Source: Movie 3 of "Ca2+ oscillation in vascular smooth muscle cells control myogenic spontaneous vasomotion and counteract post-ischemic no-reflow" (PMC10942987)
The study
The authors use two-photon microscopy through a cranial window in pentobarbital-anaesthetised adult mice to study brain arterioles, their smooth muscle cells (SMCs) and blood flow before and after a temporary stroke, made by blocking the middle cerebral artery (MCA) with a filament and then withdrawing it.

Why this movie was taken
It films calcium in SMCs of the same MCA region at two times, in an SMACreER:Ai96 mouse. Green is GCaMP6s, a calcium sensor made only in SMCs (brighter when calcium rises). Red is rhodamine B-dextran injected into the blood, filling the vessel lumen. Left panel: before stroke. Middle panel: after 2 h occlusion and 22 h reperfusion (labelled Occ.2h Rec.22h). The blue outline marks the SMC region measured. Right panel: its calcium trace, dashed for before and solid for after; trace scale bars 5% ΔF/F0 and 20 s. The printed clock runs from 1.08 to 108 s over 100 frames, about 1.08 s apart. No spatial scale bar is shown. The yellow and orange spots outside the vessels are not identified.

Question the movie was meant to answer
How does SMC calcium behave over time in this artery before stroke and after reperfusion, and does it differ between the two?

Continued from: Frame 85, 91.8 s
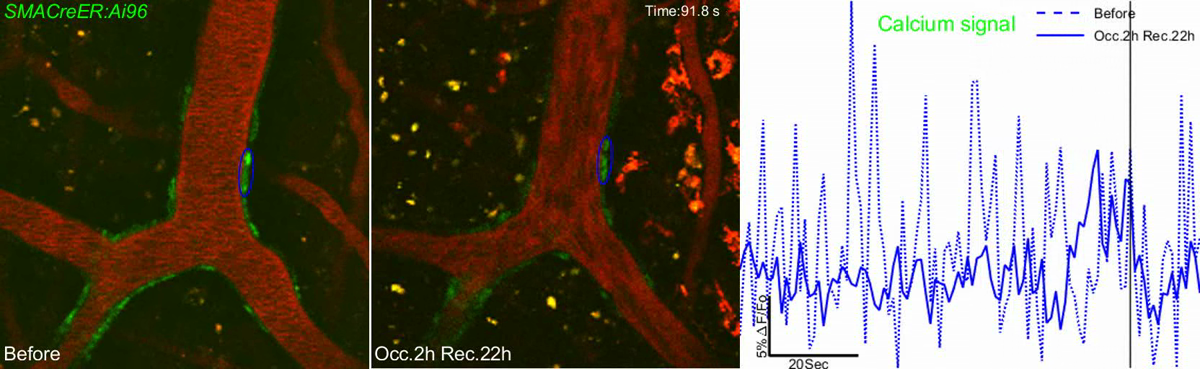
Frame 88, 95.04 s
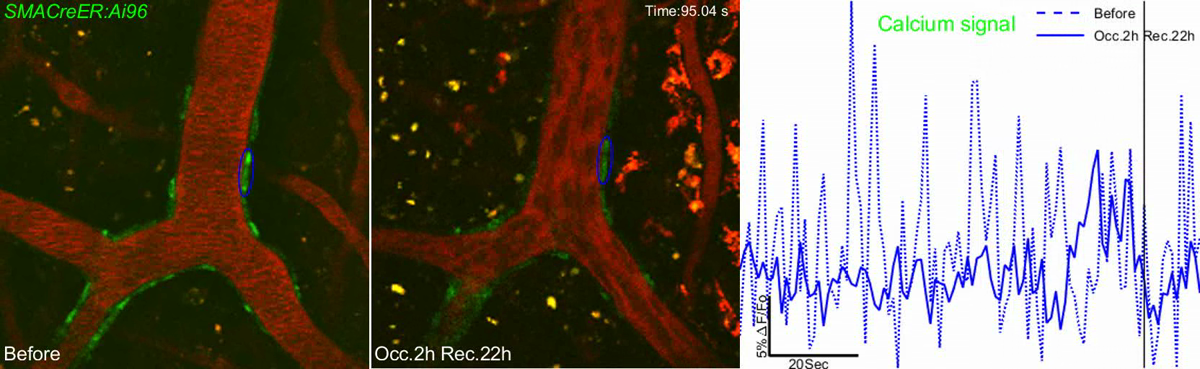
After reperfusion, the measured SMCs clear much of the calcium of their active cluster. The trace loses roughly 8% ΔF/F0 by 92.88 s, mostly in about one frame, rebounds by only 1–2%, and is slipping lower by the current frame. So removal, by pumps into stores or out of the cell, can still be quick here, and the slow build-up more likely reflected prolonged or overlapping release or entry. Clearance looks incomplete, however: GCaMP6s inside the outline dims but stays brighter than in the first minute, as does most of the wall around the fork. The trace returns to its old level probably because it is drawn against a moving baseline. SMCs at the opposite branch corner meanwhile brighten again, so local events continue on top of the wall-wide elevation.

Before stroke, the measured SMCs clear about 16% by 93.96 s and rise again by roughly 11% at the current frame. Their post-stroke counterparts clear calcium without that strong re-firing.

Neither trunk visibly changes calibre, and the post-stroke blood lanes keep rearranging.

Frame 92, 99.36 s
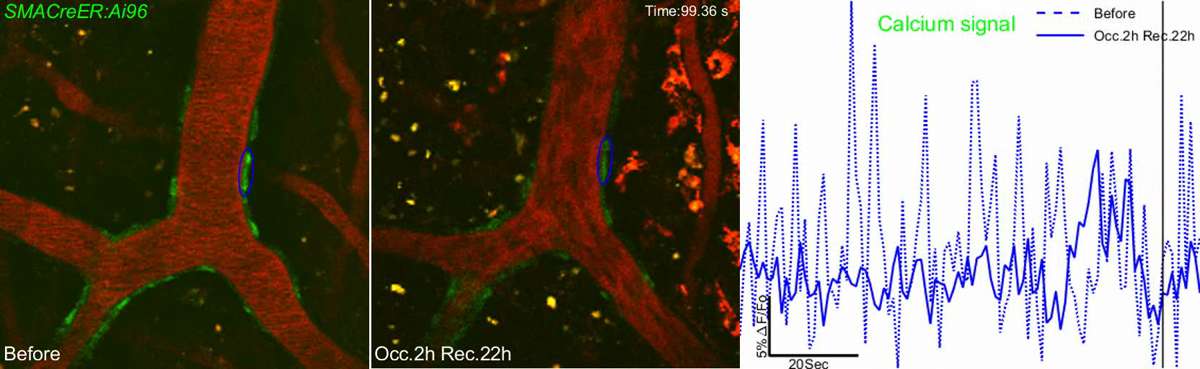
After reperfusion, the measured SMCs finish the fall from their active cluster. The trace slips a few percent further to a trough near 97–98 s, then recovers by about 3%, within noise, so the cells do not re-trigger. They have not fully returned to rest: GCaMP6s in the outline still stands clearly above its level in the first minute, and so do the flow divider, the side branch and the wall just downstream. The wall as a whole therefore appears to keep its calcium raised, even though the trace, probably drawn against a moving baseline, looks flat again.

SMCs on the opposite trunk wall, just upstream of the branch corner, brighten from about 98 s and remain lit, beside corner SMCs that are already bright. A signal passing along the wall is possible, but no moving front is visible.

Before stroke, the measured SMCs lose about 14% to a trough near 97 s, then recover by about 8% by the current frame. Neither trunk clearly changes calibre, and shifting post-stroke blood lanes show continued flow.

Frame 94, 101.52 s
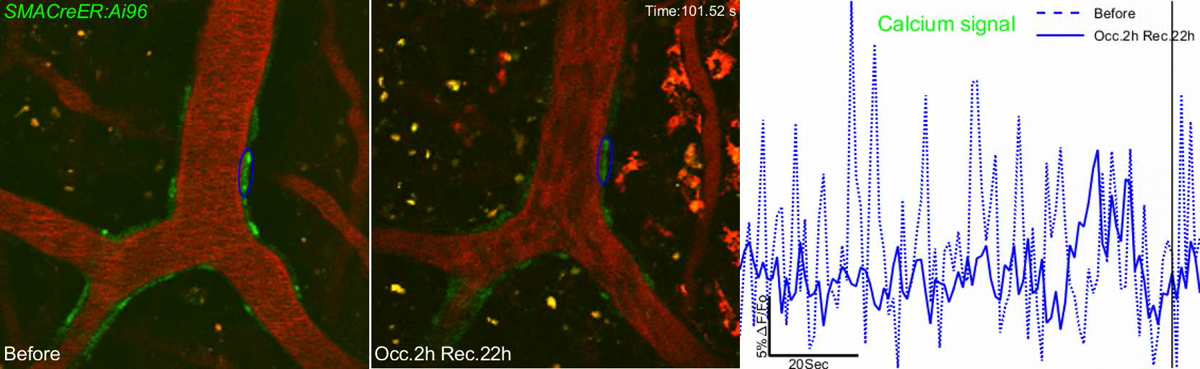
Before stroke, the measured SMCs hold a modest calcium plateau: the trace completes a climb of about 10% ΔF/F0 from its 97 s trough near 100.4 s, then eases slightly by the current frame. SMCs just downstream brighten over the same interval, so neighbours can be active together as well as out of phase. Shared input or coupling through gap junctions is possible, but one overlap cannot show it.

After reperfusion, the measured SMCs rise only about 2%, within noise, and do not re-trigger, though their GCaMP6s still stays above its early level. The SMCs lit earlier on the opposite trunk wall dim within one or two frames, and the corner SMCs fade too, while the patch downstream of the outline stays bright. Those differing courses favour local calcium handling over a focus shift. Neither trunk visibly changes calibre, and shifting post-stroke blood lanes indicate continued flow.

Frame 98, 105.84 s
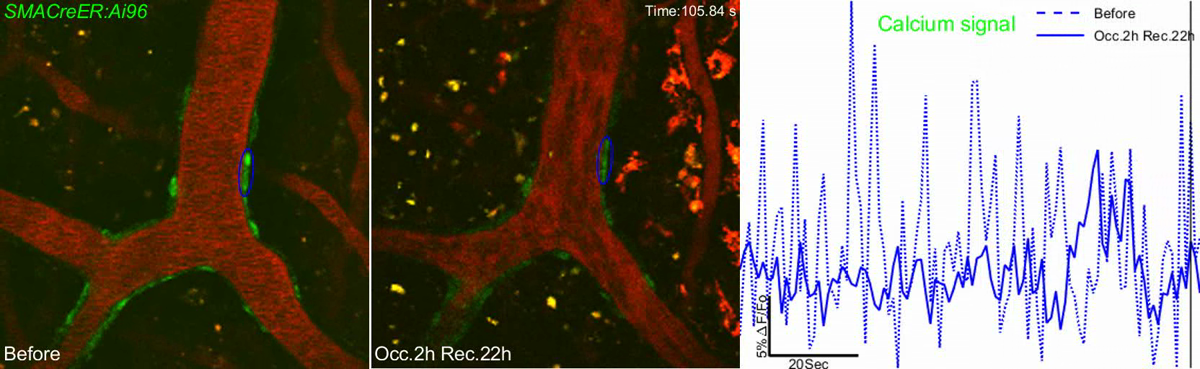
Before stroke, the measured SMCs fire two large calcium transients back to back. After dropping to one of their lowest levels near 102.6 s, calcium rises by more than 20% ΔF/F0 within one frame to a peak at 103.68 s, falls sharply, and peaks again, slightly lower, at the current frame. The cells therefore re-trigger strongly about 2 s after a near-maximal event, so a smaller second response is not obligatory. SMCs on the opposite trunk wall near the fork are also bright at the current peak, another overlap that could be coincidence or coupling.

After reperfusion, the measured SMCs waver by only about 4%. A patch of SMCs on the opposite trunk wall, where activity appeared near 98 s, lights up abruptly in the current frame while the outlined wall changes little. This is probably another local calcium rise, suggesting that some surviving cells remain repeatedly excitable. Neither trunk clearly changes calibre, and the post-stroke blood lanes keep shifting.

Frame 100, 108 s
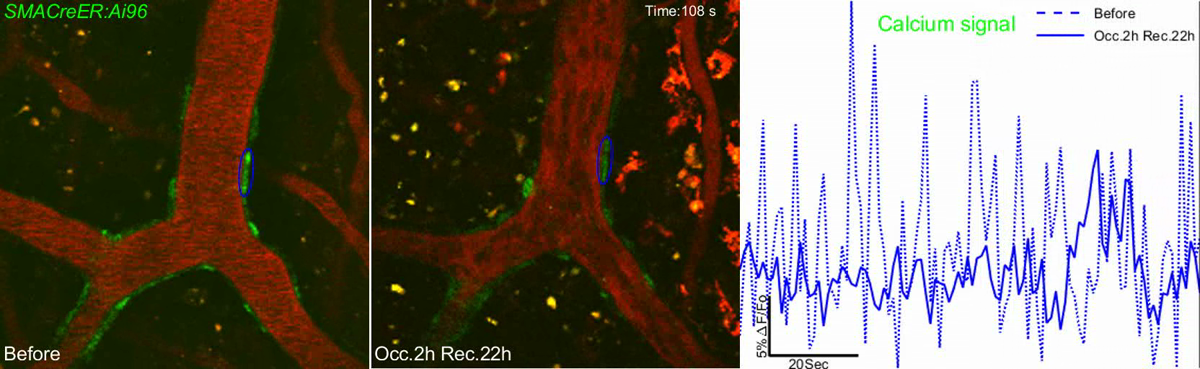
After reperfusion, the small SMC profile on the opposite trunk wall, just upstream of the branch corner, completes a strong calcium rise: GCaMP6s, already up at 105.84 s, reaches about two and a half times its resting signal by 106.92 s and stays high at 108 s. Meanwhile the measured SMCs slip by about 4% ΔF/F0, so a local rise is again likelier than a focus shift. It does not visibly spread to its neighbours or narrow the lumen. Shifting blood lanes show continued flow.

Before stroke, the measured SMCs come down from their second large peak, and the patch on the opposite wall dims within a frame or two.

Overall, the measured SMCs change from frequent, brief, local transients to a quiet first minute followed by a slow rise shared by much of the wall, which has not fully subsided at the end. Single post-stroke SMCs still signal strongly, so the deficit looks uneven, perhaps from impaired triggering or coordination. This single artery cannot show the cause, resting calcium or consequences for tone.

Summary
Smooth muscle cells (SMCs) sleeve this artery. In arterial SMCs generally, calcium entry and store release drive contraction, and pumps restore rest. Before stroke, the measured SMCs fired repeatedly, usually every few seconds, clearing calcium within a few seconds or less. The largest transients exceeded 20% ΔF/F0 (near 27, 32 and 103.7 s). Most other wall patches kept no fixed timing relation to them, so signalling was mainly local, with occasional overlaps.

After 2 h occlusion and 22 h reperfusion, the measured SMCs stayed quiet for about 75 s, wavering no more than tissue without SMCs. A cell at the opposite trunk–branch corner was active meanwhile, near 28–38 s and again from 54 s, and a neighbour just upstream lit near 98 s and 106–108 s. From about 60–75 s a slow rise spread over much of the wall: the small side branch first, then the flow divider, the measured-side branch and the measured patch. The measured trace climbed about 15% to a peak at 84.24 s and fell after 92 s, but GCaMP6s there and around the fork stayed above its early level to the end. Blood kept moving, and neither trunk visibly narrowed.

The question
The movie answers the question clearly for this patch, but only partly for the artery. Before stroke, calcium oscillates often, with large, brief, irregular transients; after reperfusion these are missing, and one slow, prolonged rise appears instead. The trace shows the loss best, supported by pre-stroke frames near 27–32, 55–66 and 103–106 s and post-stroke frames before 75 s. It hides the lasting elevation, probably because it is drawn against a moving baseline; the post-stroke wall itself shows this at 77–108 s. Frames near 32, 57 and 108 s show single SMCs still strongly active. One artery, one outlined region and one-second sampling cannot establish generality or cause. The fainter post-stroke wall may hide small events, and ΔF/F0 cannot compare resting calcium.

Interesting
1. Post-stroke SMCs show two kinds of activity: long events in single cells at the opposite corner, lasting around 10 s or more, and a slow rise across much of the wall. The pre-stroke pattern was brief and scattered. Surviving cells may be depolarised together, or overloaded and slow to recover. The wall-wide brightening is clear and bodies outside the vessel barely share it, but a small focus shift is not excluded. Test with a calcium-insensitive reference label, volumetric imaging, and single-cell tracking with death markers.

2. Blood-cell shadows change from stripes along the scan lines, in every branch, to streaks along the vessel axis, and the measured-side branch is about a fifth narrower while the trunk is nearly unchanged. Cells probably outran the scan before stroke and moved more slowly afterwards, perhaps against raised downstream resistance. The pattern change is clear; the slowing is inferred. Test with line-scan velocity, labelled red cells and cross-sectional diameters.

3. Neither the large pre-stroke transients nor the wall-wide post-stroke rise narrows the lumen measurably; before stroke it even widens by a few percent, which may be focus. Local events may average out around the wall, or contraction may be weakly coupled to calcium. In ear arterioles of conscious mice, near-uniform calcium oscillations accompany clear diameter swings, and both are rare under anaesthesia (PMC4188025), so poor synchrony or anaesthesia may matter. Confidence is moderate, because changes of 1–2% could be missed. Test with fast circumferential imaging, diameter measurement and myosin light-chain phosphorylation.

